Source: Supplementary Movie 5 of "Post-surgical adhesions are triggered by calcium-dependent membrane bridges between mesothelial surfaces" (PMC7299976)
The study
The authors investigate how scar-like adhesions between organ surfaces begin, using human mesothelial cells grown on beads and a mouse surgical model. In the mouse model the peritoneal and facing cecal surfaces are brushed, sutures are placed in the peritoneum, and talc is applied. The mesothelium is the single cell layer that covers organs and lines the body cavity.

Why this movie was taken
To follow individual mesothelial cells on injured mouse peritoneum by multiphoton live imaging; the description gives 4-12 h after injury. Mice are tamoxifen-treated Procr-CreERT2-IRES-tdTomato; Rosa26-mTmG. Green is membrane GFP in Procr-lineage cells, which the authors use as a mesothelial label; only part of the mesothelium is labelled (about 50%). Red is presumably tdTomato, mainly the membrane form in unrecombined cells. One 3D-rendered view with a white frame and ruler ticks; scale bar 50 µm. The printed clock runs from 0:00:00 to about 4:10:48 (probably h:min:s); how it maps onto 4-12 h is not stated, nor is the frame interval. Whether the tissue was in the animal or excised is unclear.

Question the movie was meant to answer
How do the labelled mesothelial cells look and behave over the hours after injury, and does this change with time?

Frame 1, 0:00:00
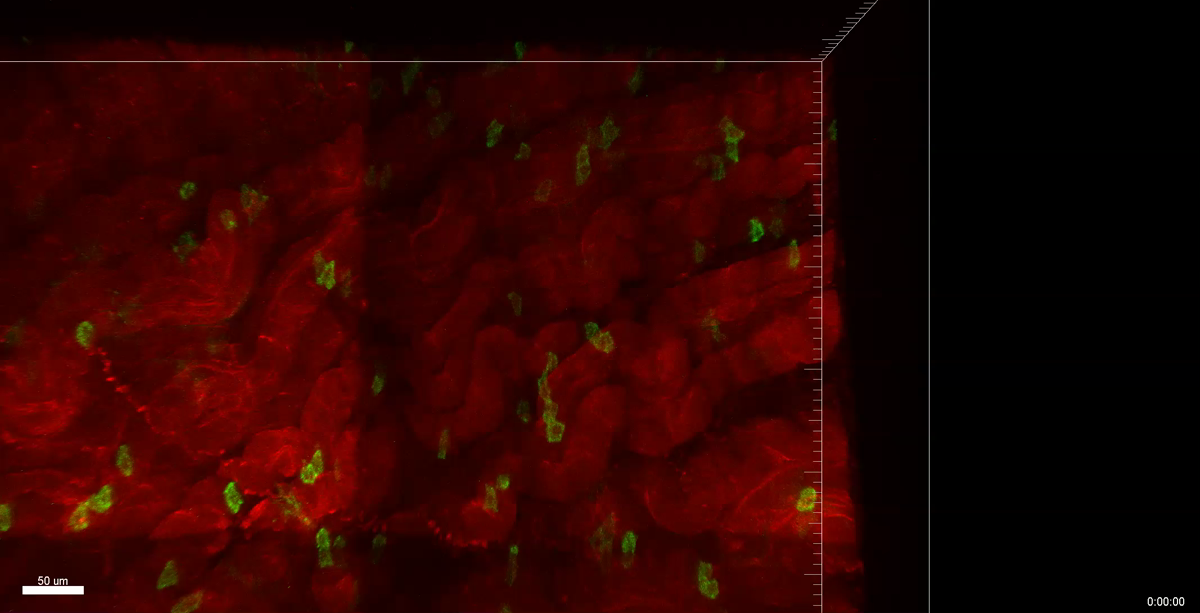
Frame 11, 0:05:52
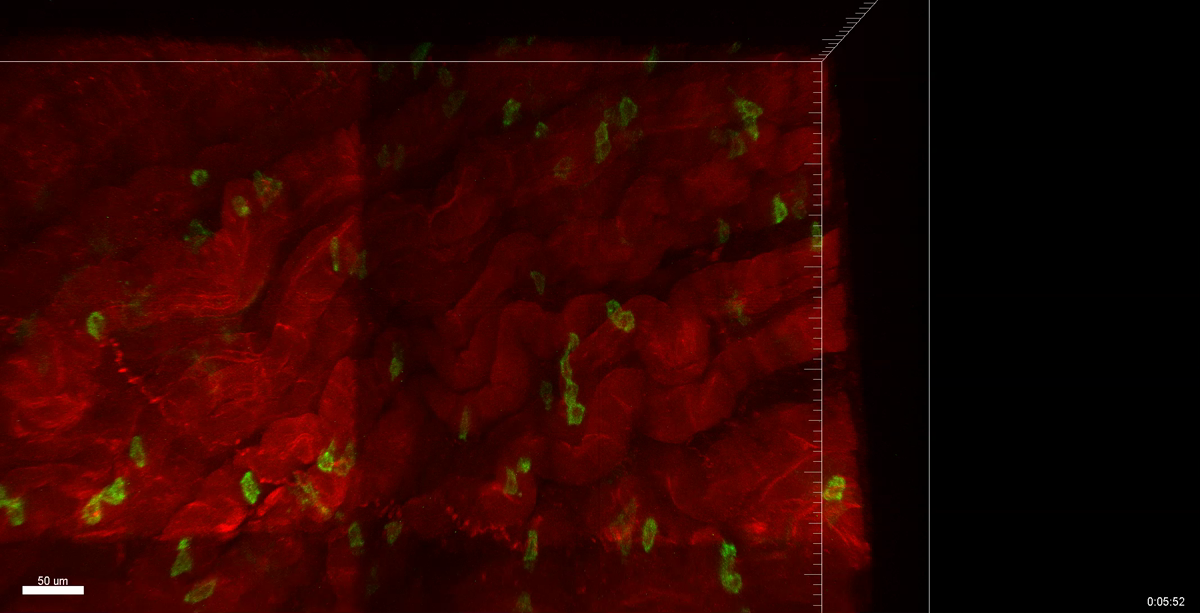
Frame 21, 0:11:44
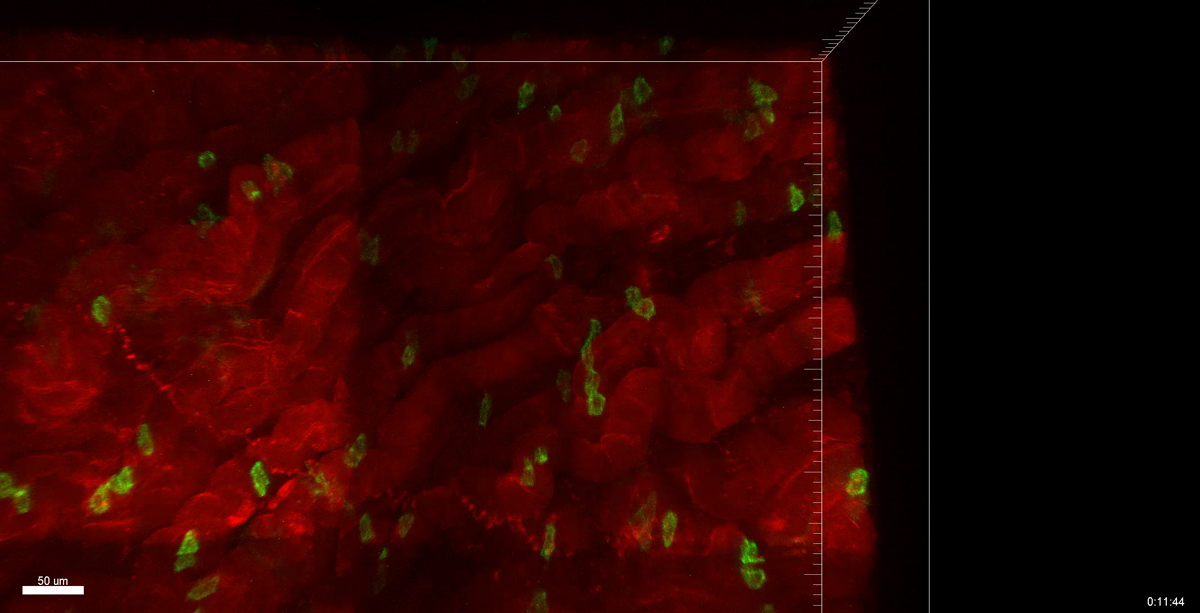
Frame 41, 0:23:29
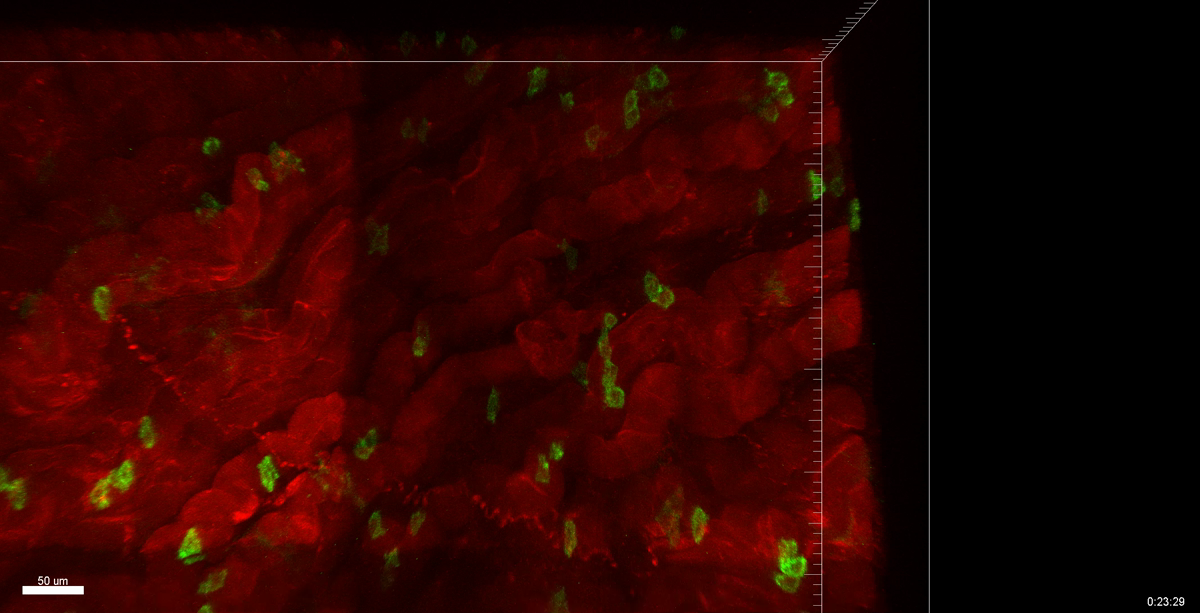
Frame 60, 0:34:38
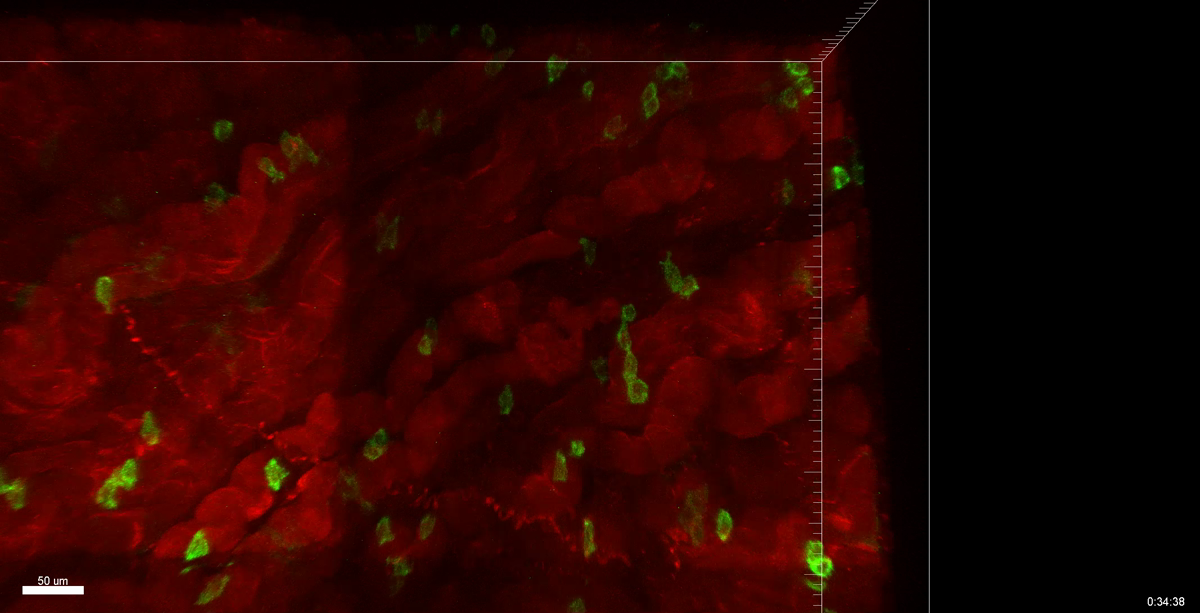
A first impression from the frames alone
The labelled population shifts from angular to round after a long delay, although single cells reverse. Cells are mostly angular or elongated and partly joined through frame 205, but mostly compact and near-circular by frames 360–500. Little average change occurs before about 2:15–2:30. Individual cells re-extend and withdraw tails in between. A delayed trend made of reversible steps suggests a gradual change in the balance of contractility and adhesion, or a late signal, rather than immediate mechanical damage. Rounding might precede detachment, activation or death; the movie cannot say which.

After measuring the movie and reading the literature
Labelled lining cells round up after a delay
In one movie of injured mouse peritoneum, 21 of 23 labelled lining cells followed over time became rounder, mostly after about two hours on the movie clock, but without an uninjured control nobody can say whether the injury or the imaging caused it.

What caused the change cannot be tested here: there is no uninjured movie, death dye, depth or force measurement, and only one field. What can be tested is whether the cells really change shape, and they do. Of 23 labelled cells followed through both periods, 21 became rounder and 20 less elongated. This survives three segmentation thresholds, restriction to 19 initially isolated cells (17 rounder) and restriction to 16 cells unsaturated late (14 rounder). Newly visible cells were less round, so they do not create the trend.

The timing is looser than the reader wrote. Strictly round cells numbered 1/23 at 1.75-2.2 h, 10/23 at 2.2-2.6 h and 15/23 at 3.2-4.2 h; with a lower threshold the first step was 5/23 to 10/23. Circularity has its midpoint at 2.30 h, bootstrap 2.12-2.70 h, but single cells are spread, quartiles 1.83-2.89 h. Elongation declines gradually from the start, 1.90 to 1.58 before 2.2 h. A late rise in circularity is supported; complete quiet before it is not. The clock itself is uncertain: Fig. 2f labels the end 8 h, the movie 4:10:48.

Blur could raise circularity, though it hardly alters elongation; ragged structures stay ragged as they brighten. So optics may add to the effect but do not explain it.

Reversals are visible in one hand-picked cell. Across 23 cells, drops in circularity were fewer than noise would give, 8 against 11.6. Separation is clear in one of three measured close pairs. Neither should be generalised.

The proposed shift in contractility and adhesion, or a late signal, is therefore possible but untested. The contrast with immediate mechanical damage is not established, because imaging began hours after brushing and slow effects of damage would look the same. Stress from the preparation is a serious rival: Methods describe agarose-embedded samples and the muscle uncoils and fades. Tilting or lifting cells would also look round in a single rendered view.

The source paper displays the two end states of these cells in Fig. 2f, describing junction loss and protrusions, and its model in Fig. 6 shows rapid protrusion, without rounding. Rounded, separated mesothelium hours after insult is known from fixed rat tissue (PMC3707227), and roundness has been quantified later in disease (PMC8677808). What is left is a live time course in 23 cells of one field: modest, and worth repeating with an uninjured control.

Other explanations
1. Preparation stress, phototoxicity or tissue decline. For: Methods say multiphoton samples were embedded in 4% agarose, with no live-incubation details in the passages read; muscle fibres uncoil and fade. Against: at least one cell still moves tails late. Probability 0.4; can act together with injury.

2. Blur, gain, saturation or depth change. For: green peak rises 2.4-fold; two non-rounding structures also brighten; blur raises circularity. Against: AR is insensitive to blur, and 16 unsaturated cells show the same change. Whole cause 0.05; part of the circularity rise likely.

3. Cells lifting or tilting so that only the projection rounds. One rendered view cannot exclude it. 0.15.

4. Newcomers or merged outlines. Against: matched cells, isolated cells 17/19, late-only cells less round. 0.03.

5. Response to red round cells (leukocytes or unlabelled mesothelium, untested). They become conspicuous from about frame 300, at or after onset; the counter is contaminated early by muscle texture (50-97 blobs before 1 h, 159 late). 0.1.

6. Slow consequence of the original mechanical damage. Not excluded: a delay on the movie clock is not a delay from injury, which came hours earlier.

These are not mutually exclusive.

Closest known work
PMC7299976 (source, opened): same field and cells at two time points, called junction loss; no time course, no shape measure, no word on rounding found.

PMC3707227 (opened), nearest outside paper: rat mesothelium 12 h after 2 h dry CO2 insufflation is 'distinctly rounded' with separation and loss. Same: rounding within hours of serosal insult. Differs: fixed tissue, one time point, desiccation.

PMC8677808 (opened): rounder mesothelial cells 7 days after injury plus contamination and in appendicitis; roundness quantified in patients and correlated with EGFR. Differs: fixed, later or clinical.

PMC8147932 (opened): review; wound-edge mesothelium loses polarity and detaches.

PMC8160448 (opened): review; loss of cohesion, detachment, intravital macrophage recruitment.

PMC12985487 (abstract only): mesothelial retraction within seconds of minor trauma.

Left as new: a live, matched-cell course with its rise in circularity near 2.3 h on the clock, in one field.

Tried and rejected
Rejected as whole cause: gain or clipping, blur (AR), saturation (16 unsaturated cells), merged neighbours (19 isolated cells), late arrivals, one choice of threshold. Claims that failed or weakened: population reversibility, 8/23 against 11.6 by chance; a sharp onset, because AR falls gradually and the jump size depends on threshold; general separation, 1 of 3 pairs; red cells as trigger. Literature searches found no live time course of mesothelial rounding after injury.

